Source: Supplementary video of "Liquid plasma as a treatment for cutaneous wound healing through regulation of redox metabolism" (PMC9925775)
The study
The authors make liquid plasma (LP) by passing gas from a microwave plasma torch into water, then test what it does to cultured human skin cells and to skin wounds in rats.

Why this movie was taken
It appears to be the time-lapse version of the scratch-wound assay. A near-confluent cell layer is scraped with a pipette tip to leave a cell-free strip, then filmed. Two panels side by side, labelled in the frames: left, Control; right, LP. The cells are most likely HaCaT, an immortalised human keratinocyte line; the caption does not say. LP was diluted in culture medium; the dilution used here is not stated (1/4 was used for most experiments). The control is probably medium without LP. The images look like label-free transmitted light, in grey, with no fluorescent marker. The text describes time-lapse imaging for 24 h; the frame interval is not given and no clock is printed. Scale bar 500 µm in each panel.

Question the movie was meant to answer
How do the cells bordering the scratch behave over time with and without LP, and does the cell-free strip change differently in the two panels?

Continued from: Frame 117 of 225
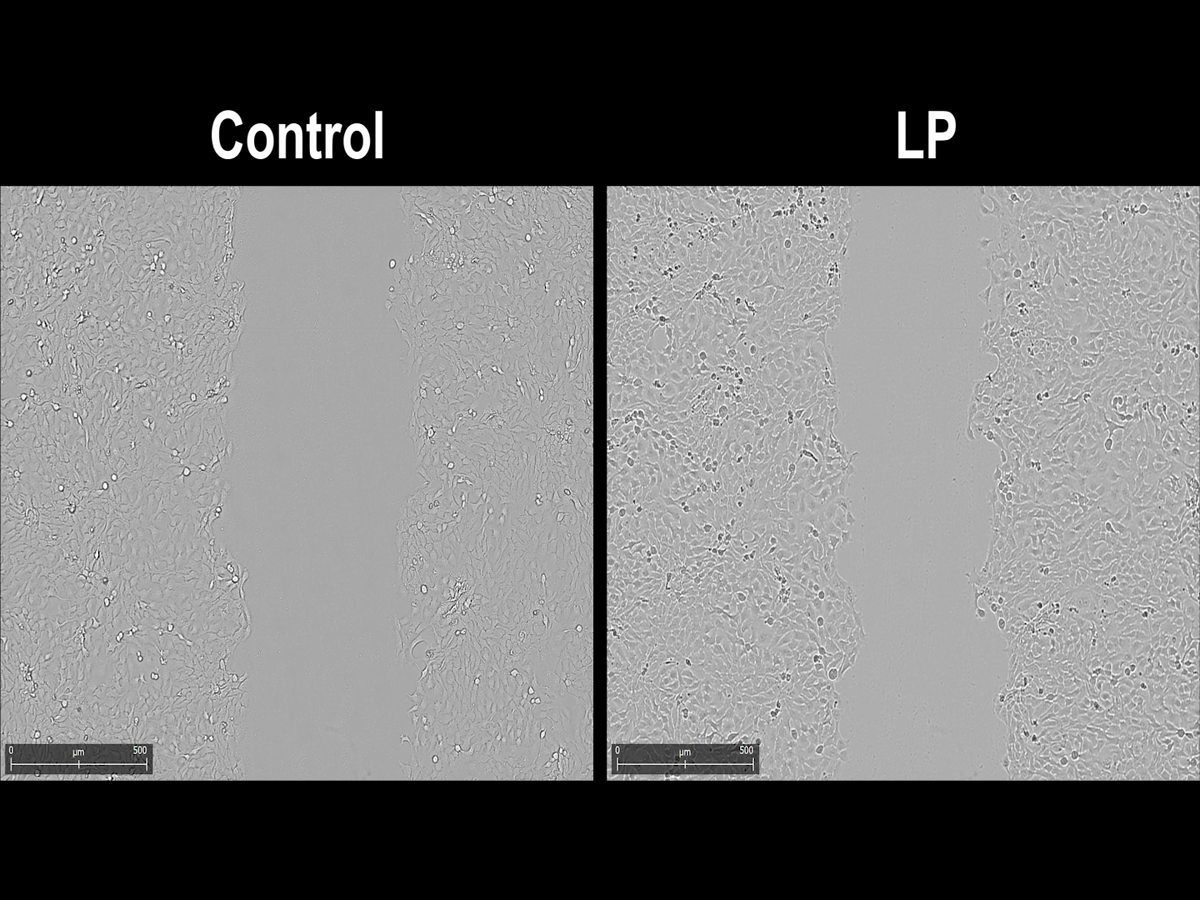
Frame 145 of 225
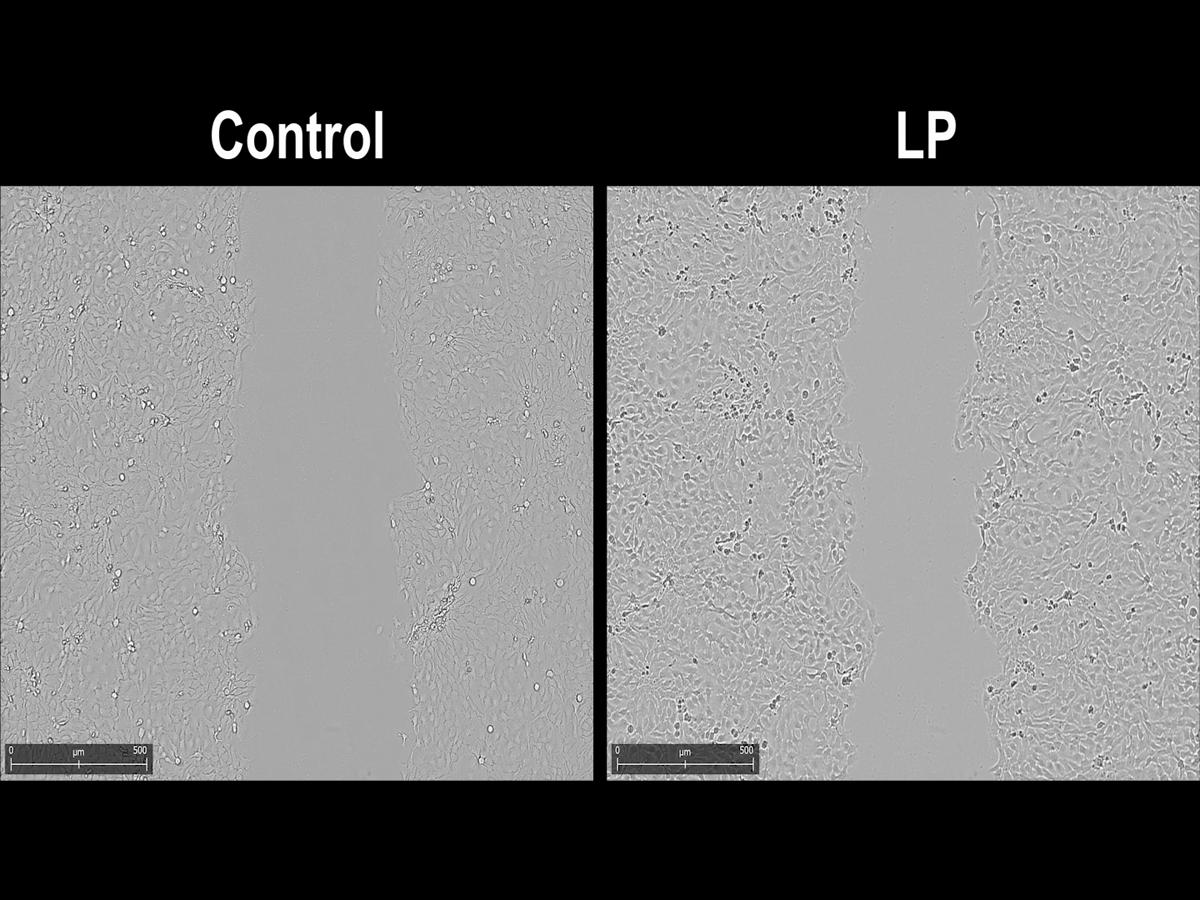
Both sheets keep closing by cohesive crawling, a little more slowly than before, and LP extends its lead. Its margins gain about 41 µm on average, leaving a gap of about 0.37–0.49 mm. The control gains about 29 µm per margin, with some stretches nearly stalled, leaving about 0.45–0.63 mm. The lead reaches about 0.12 mm, although gains along the two fronts still overlap.

The small opening inside the LP sheet has closed, its neighbours spreading across it early in the interval. That argues against continuing tearing under tension and shows that LP cells can still reseal a local loss. Rounded and lobed cells remain scattered through the sheet without obviously accumulating further.

In the control, the dense clump behind the lower part of one front compacts and then lengthens into a ridge of rounded cells about 0.3 mm long. Elongated neighbours align toward it like spokes, which fits a contracting aggregate pulling on the sheet, though extruded or dying cells may also be gathering there. The front beside it still hardly moves. Clumping and possible cell loss are therefore not specific to LP, and part of LP's lead may reflect this local hold-up in the control.

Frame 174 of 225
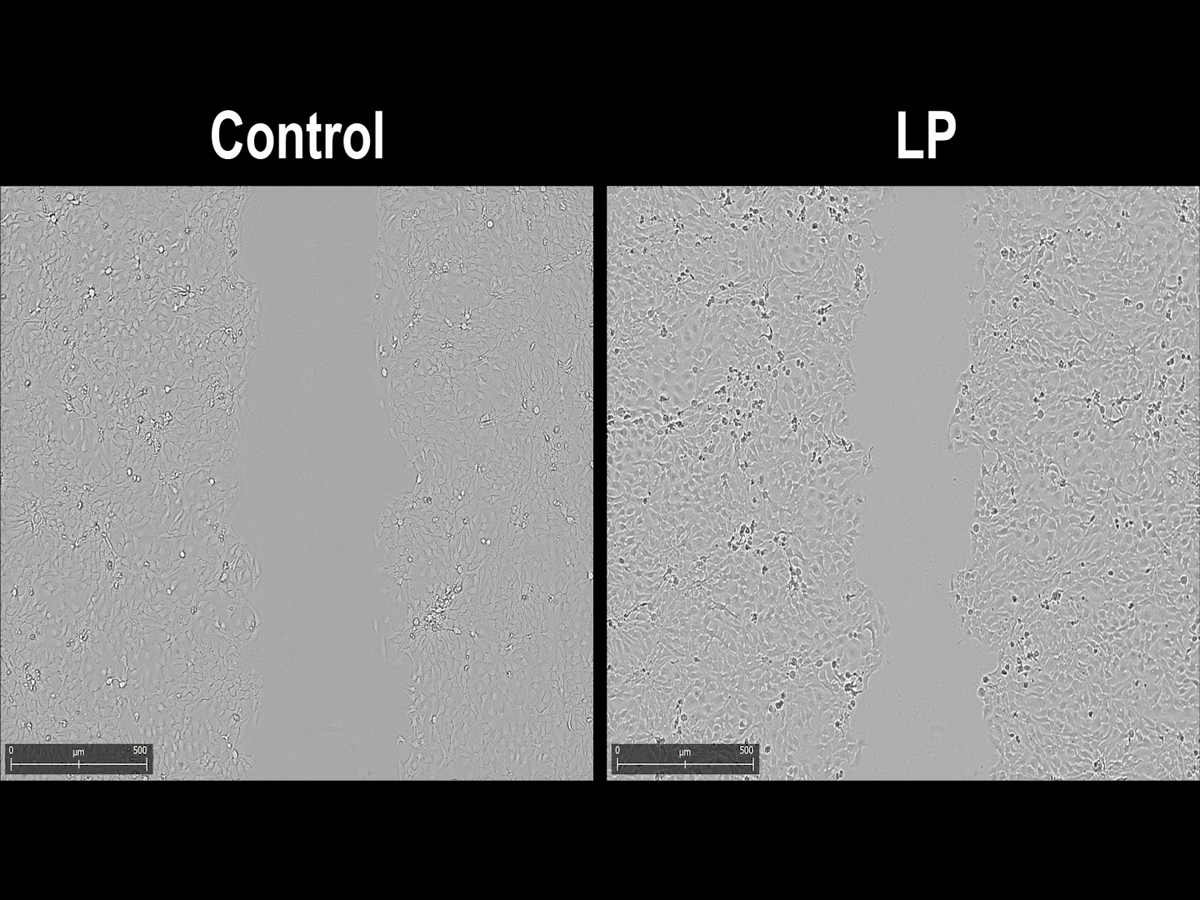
Both sheets keep closing by cohesive crawling, and both are slowing. LP margins gain about 27 µm on average, leaving a gap of about 0.28–0.45 mm, while the control gains about 21 µm per margin and still leaves about 0.43–0.61 mm. Both gain roughly a third less than in the previous interval of similar length. Because the control slows as well, a fading LP signal is not needed to explain it; a shared limit such as medium depletion or crowding is possible. LP's lead grows only slightly.

The two bulges facing each other on the lower LP margins come closest together, about 0.24 mm apart, with followers still packed behind. Along the recessed stretch between bulges, several rounded cells, some in close pairs, appear at the very edge and become fewer by the end. That fits mitotic rounding and respreading, though detachment is possible. Rounding would briefly remove a border cell's traction and could locally slow that stretch.

Just behind the lower LP front, a compact dark cluster loosens into separate rounded bodies, probably extruded or dying cells. The control's cluster also persists, so such clumping is still not specific to LP. Bright rounded cells thin out across the control, perhaps because fewer cells are dividing.

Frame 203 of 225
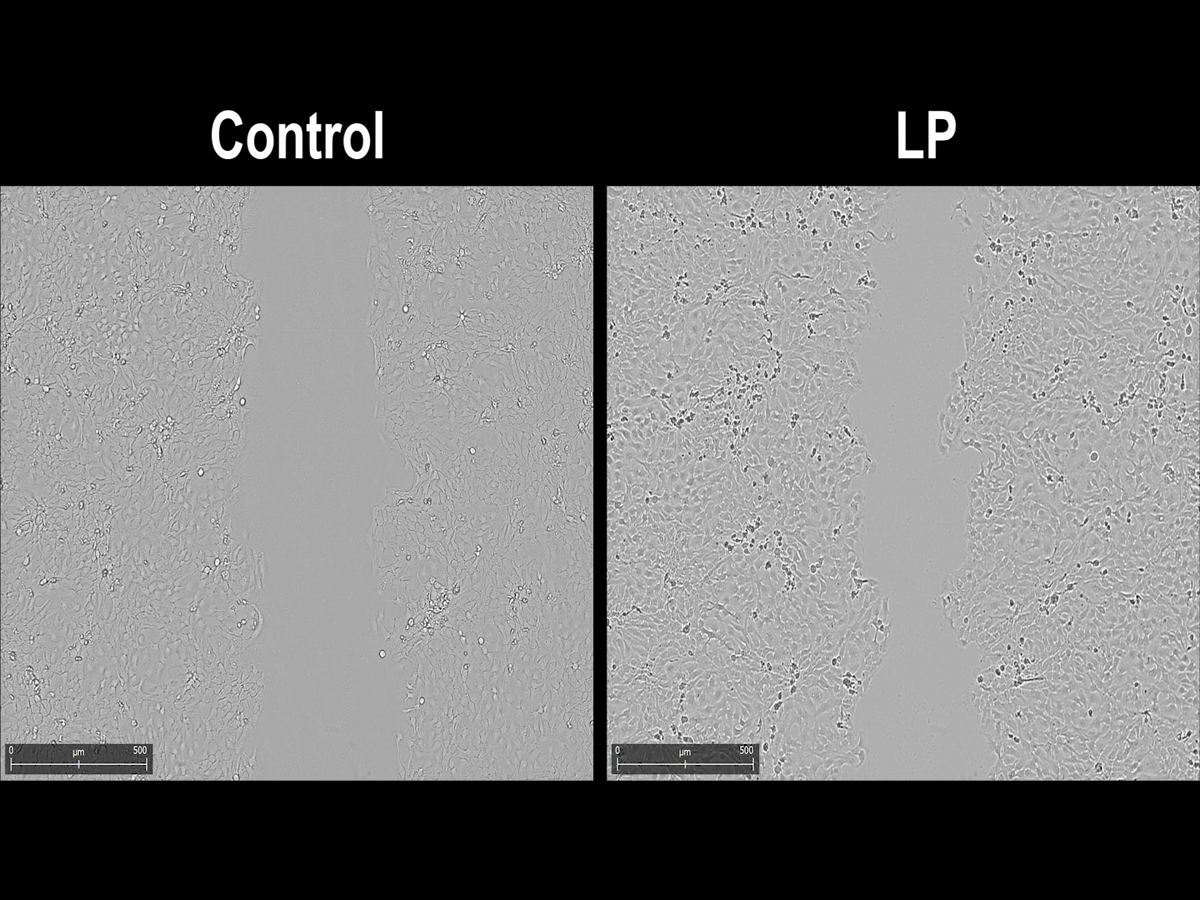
Both sheets are still closing by collective crawling, now slowly and locally, and neither strip has been bridged. LP margins gain about 18 µm on average, leaving about 0.24–0.44 mm, while the control gains about 17 µm per margin, with some stretches nearly stalled, leaving about 0.39–0.56 mm. The two now move at the same pace, so LP keeps a lead that was built earlier.

At the tip of one LP bulge, a border cell appears rounded for part of the interval, and the tip then carries a flattened, pointed cell. This fits temporary rounding and respreading, with traction resuming, though one cell may have replaced another. Nearer the top, LP cells reach into the strip from both sides without touching.

Among the dark bodies behind the lower LP front, one cell stretches out a thin, straight process about 0.1 mm long, directed back into the sheet, away from the strip. Tension between the clump and the cells behind it may be drawing it out, but independent spreading is possible. The control's cluster persists, while attached cells in both sheets stay cohesive.

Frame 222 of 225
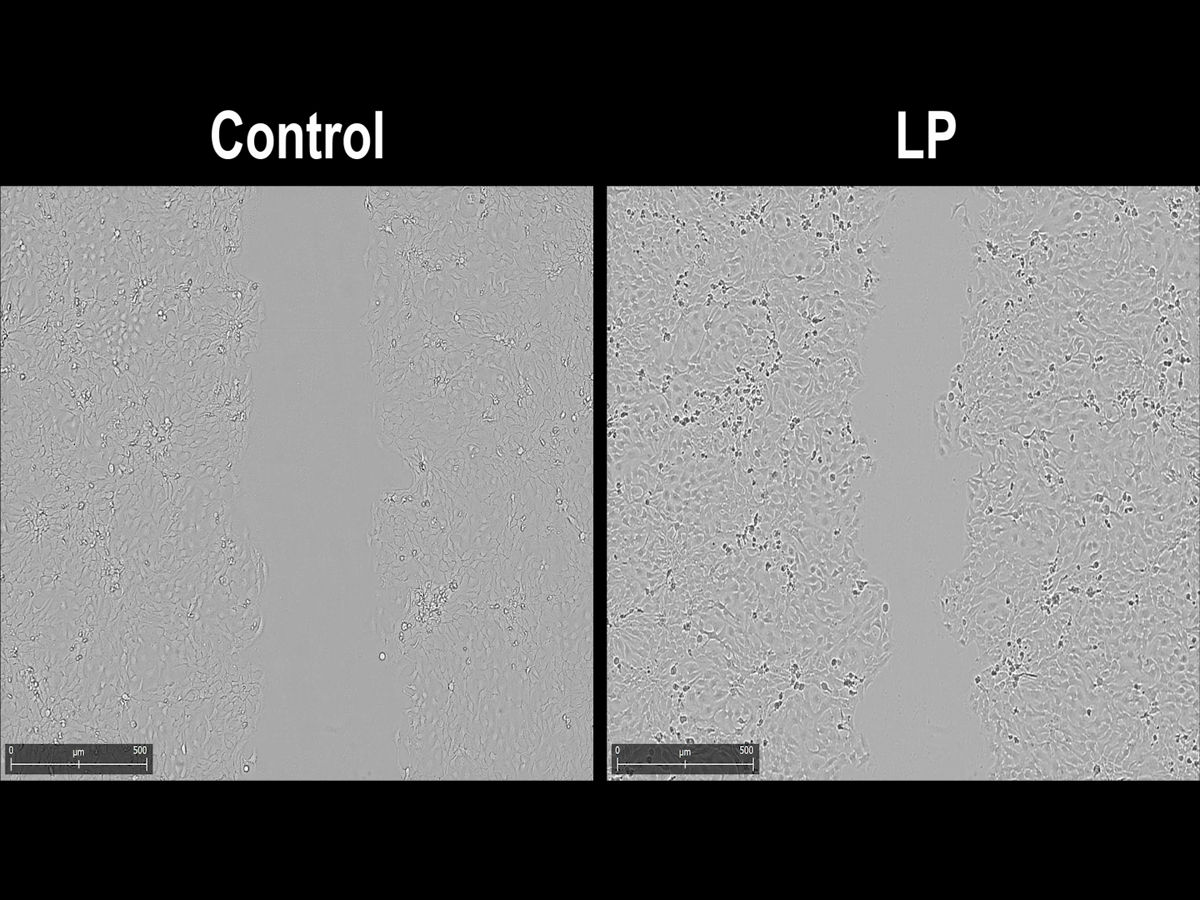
Both sheets are still crawling as cohesive layers near the end of the movie, but progress is slight, and neither wound has been bridged. LP margins gain about 9 µm on average and at most about 25 µm along most stretches, leaving roughly 0.2–0.4 mm, while the control has nearly stopped, averaging about 3 µm, and leaves about 0.4–0.55 mm. LP's lead persists, at about 0.15 mm.

The middle LP bulge edges forward with its flattened border cells still joined to the sheet, as expected if they supply local traction. Near the top, a branched, loosely connected LP cell repeatedly changes shape with no net advance, so protrusion alone does not ensure progress; its adhesions or contact with followers may limit it. Just behind a recessed LP margin, a rounded cell becomes a close pair that then blends back into the sheet, as in mitosis and respreading, so LP cells probably still divide this late.

The control's rounded cluster persists. Overall, the movie fits a modest LP benefit to migration, gained in the early and middle parts and not at the end, but one field per condition cannot establish this or identify its signal.

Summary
These cells, probably HaCaT keratinocytes, close the scratch as attached sheets. Border cells crawl onto bare substrate and followers keep contact, presumably through cadherin junctions. Lamellipodia and signalling molecules are not resolved here, so Rac-driven crawling is inferred from other epithelia.

Both strips begin about 0.88 mm wide. The margins make no net advance by frame 11 and have moved only about 10–20 µm each by frame 21. Steady advance follows and is fastest between about frames 60 and 115. Mean gaps are 0.69 mm in control and 0.63 mm in LP at frame 88, then 0.56 and 0.43 mm at frame 145. Both sheets slow from about frames 100–120 onward, leaving about 0.48 mm in control and 0.33 mm in LP at frame 222, with neither strip bridged.

Bare patches behind both fronts fill in, by about frame 60 in LP and 90 in control. Rounded cells in both sheets split into pairs, and some LP daughters can be seen to respread, so cells divide with or without LP. Rounded clusters build up in both sheets. The 225 frames hold only 46 different images, so if the movie spans the stated 24 h evenly they are about half an hour apart, and LP margins then move at roughly 17 µm/h at their fastest, control at about 14 µm/h. No clock confirms this.

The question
The movie answers this partly. Border cells in both conditions advance as cohesive, uneven fronts, and the LP strip narrows more. From equal widths at frame 1, LP closes about 63% and control about 46% by frame 222. The LP lead appears in two steps: to about 40–60 µm during frames 11–49, level until about frame 88, then up to about 135 µm by frame 160. It changes little afterwards.

By the end the ranges of gap width along the two strips barely overlap, but there is one field per condition. The control began with about twice as much bare area inside its sheet; filling that extra area accounts for only about a fifth of the final difference. Part of the second step reflects one control stretch that stalls beside a dense cell cluster. The movie therefore supports modestly faster closure with LP, but cannot establish its size, its cause or the share due to proliferation.

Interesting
1. In the control, cells around a sparse gap draw together by frame 117 into a clump that becomes a ridge about 0.3 mm long, with elongated neighbours pointing toward it and a nearly stalled front beside it. Smaller clusters occur in LP. They could be contractile aggregates that hold back the front, or extruded and dying cells. The clumping is clear, its cause uncertain, and focus prevents comparing amounts. Caspase-3/7 and membrane-integrity dyes, with actin imaging and laser cutting around a clump, would separate these.

2. Both sheets slow from about frames 100–120 with open space still ahead, and bright rounded cells become scarcer in the control over the later frames. Medium depletion, fading signals, crowding, fewer divisions or cell loss could limit them. I am fairly confident of the slowing, not its cause; as the control slows too, loss of the LP signal alone cannot explain it. Refreshing medium or LP midway, and repeating with mitomycin C to block division, would test this.

3. LP fronts become scalloped, and lower bulges face each other across the strip, about 0.15 mm apart at frame 222. Local leader cells might drive them, and in other epithelia, with supporting evidence in HaCaT, followers that pull harder come first and select the leader (PMC6110746). Original edge shape or uneven density could also explain them, and control fronts are uneven too. Confidence is low. Tracking many fields, traction-force microscopy and laser ablation of tip cells would test leadership; catalase would test whether hydrogen peroxide contributes.

